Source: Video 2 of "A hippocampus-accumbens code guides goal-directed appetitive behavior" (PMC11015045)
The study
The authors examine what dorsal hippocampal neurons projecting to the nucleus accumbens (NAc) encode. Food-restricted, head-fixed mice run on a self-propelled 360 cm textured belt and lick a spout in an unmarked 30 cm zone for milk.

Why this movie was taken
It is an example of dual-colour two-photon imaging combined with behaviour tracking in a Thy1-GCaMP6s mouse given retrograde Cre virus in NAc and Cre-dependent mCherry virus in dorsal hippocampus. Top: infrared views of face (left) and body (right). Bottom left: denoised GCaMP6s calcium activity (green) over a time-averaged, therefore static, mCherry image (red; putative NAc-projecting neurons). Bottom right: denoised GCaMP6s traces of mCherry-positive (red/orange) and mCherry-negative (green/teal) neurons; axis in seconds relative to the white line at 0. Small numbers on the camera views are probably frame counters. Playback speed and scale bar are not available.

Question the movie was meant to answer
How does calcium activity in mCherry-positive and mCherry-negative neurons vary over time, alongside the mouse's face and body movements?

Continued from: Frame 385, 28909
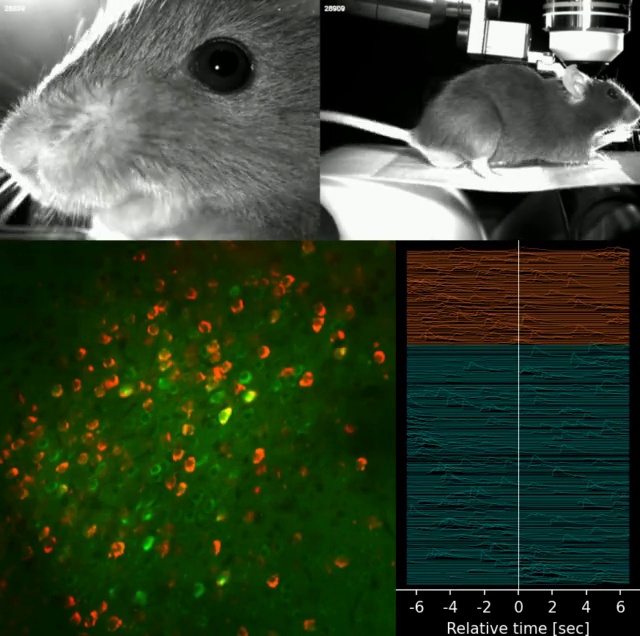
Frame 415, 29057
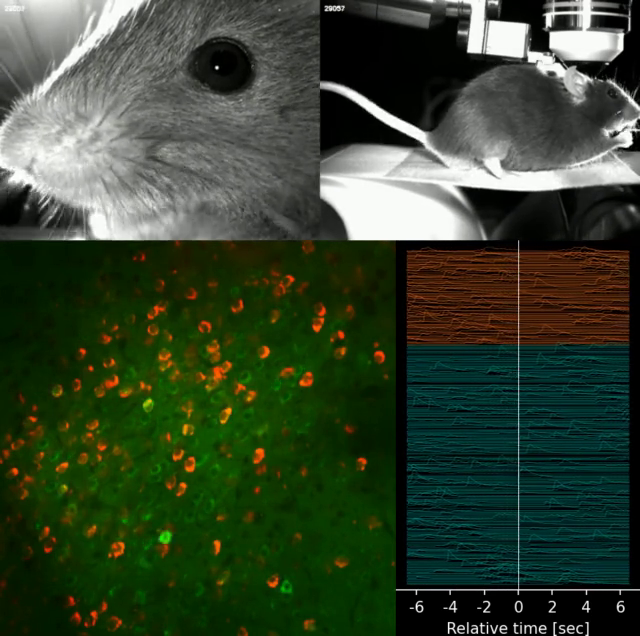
The mouse completes its stop with a forepaw held at the mouth, and a fresh group of cells from both hippocampal populations lights up before the field quietens. After the first fraction of a second, its hind foot and the belt beneath stay nearly fixed for the rest of this roughly 2 s interval. Its back stays arched and its tail stays raised. The mouse is probably feeding at the spout, but the raised paw hides the mouth, so no tongue or milk is clear.

The long-dominant mCherry-positive soma fades over about a second. Meanwhile, within roughly the first half second, a far-left putative accumbens-projecting cell, the one left of centre, and unlabelled cells near the lower edge and in the upper right all brighten, and most fade within the next second. The far-left and left-of-centre cells also fired before the previous stop. That repeat strengthens the second-lap reading, with fields near the reward zone, though braking recurs too.

With the body still, an unlabelled soma at the lower right rises, then a probably mCherry-positive soma left of centre flares and partly dims, and another soma low in the field brightens only at the end. Position cannot drive these staggered onsets; feeding, elapsed time or rest-related reactivation could.

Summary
Dorsal hippocampal pyramidal neurons fire sparsely. As one cell's spiking stops and its calcium falls, others switch on, so the active set is continually replaced. mCherry marks putative accumbens-projecting cells mixed among unlabelled neighbours, and both groups take part. Over clocks 27006 to 29057 (roughly 27 s, judged from the trace axis), the mouse ran while cells handed over one by one. By 27642 a single mCherry-positive soma dominated for seconds. The mouse nearly halted at 27751, pushed off by 27790, and braked near 27825 as activity ebbed and its tongue first appeared. It then stood and licked repeatedly for most of the interval to 28067, when several mCherry-positive cells brightened almost together. It ran on through 28607 without a pause, meeting the same patchy belt, upright strips and ridges in the same order, and many of the same cells fired again about 15 s after their first turn. The dominant soma returned before 28864, followed by braking (28909) and another stop with a forepaw held at the mouth (29057). Place or landmark fields therefore explain much of the running activity, though touch, speed and reward expectation vary along with position.

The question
Partly. Both populations show sparse, staggered calcium transients that turn over within about a second, while a few cells stay bright for several seconds. During running the identities mix: at 27642 a mCherry-positive cell dominates alongside active unlabelled ones, and at 28349 both groups are active. Licking is visible in the first stop, and a mainly mCherry-positive group came on there as licking resumed after a short pause; the second stop began with a mixed group and its mouth was hidden by the paw. Opposite changes in neighbouring cells argue against one shared movement signal. The movie cannot show a group difference: it covers under two laps, position and speed are not plotted, no lick or milk signal is shown, and GCaMP6s decay blurs offsets.

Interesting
1. The population pattern during the strip passage before 27384 returned about 15 s later with the same strips (correlation between the two passes up to about 0.85). The dominant mCherry-positive soma also returned, but later relative to the ridges. Stable place fields, or responses to the cues themselves, could explain the first. Confidence is high that activity recurred, moderate that position or cues drive it. Moving strips or the reward zone independently, over many laps, would separate cues, place and reward approach.

2. Four mCherry-positive cells, and more weakly the long-dominant one, brightened within about a quarter of a second as licking resumed before 28067. Three of them also came on nearly together about 9 s later, soon after 28607, while the mouse ran without licking. They may combine lick or reward input with a place field, or belong to a linked assembly. Confidence is high for the joint onsets, low for the mechanism. Lick sensing, omitted rewards and simultaneous local field recording would distinguish licking, consumption and ripple-related reactivation.

3. Other neurons, mostly unlabelled, came on one after another while the mouse stood still, after visible licking had ended (before 28067) and again during the second stop (29057). They could mark elapsed time, reward or preparation to leave. Confidence is high for the staggered onsets, low for the cause. Varying how long the mouse must wait would test it.

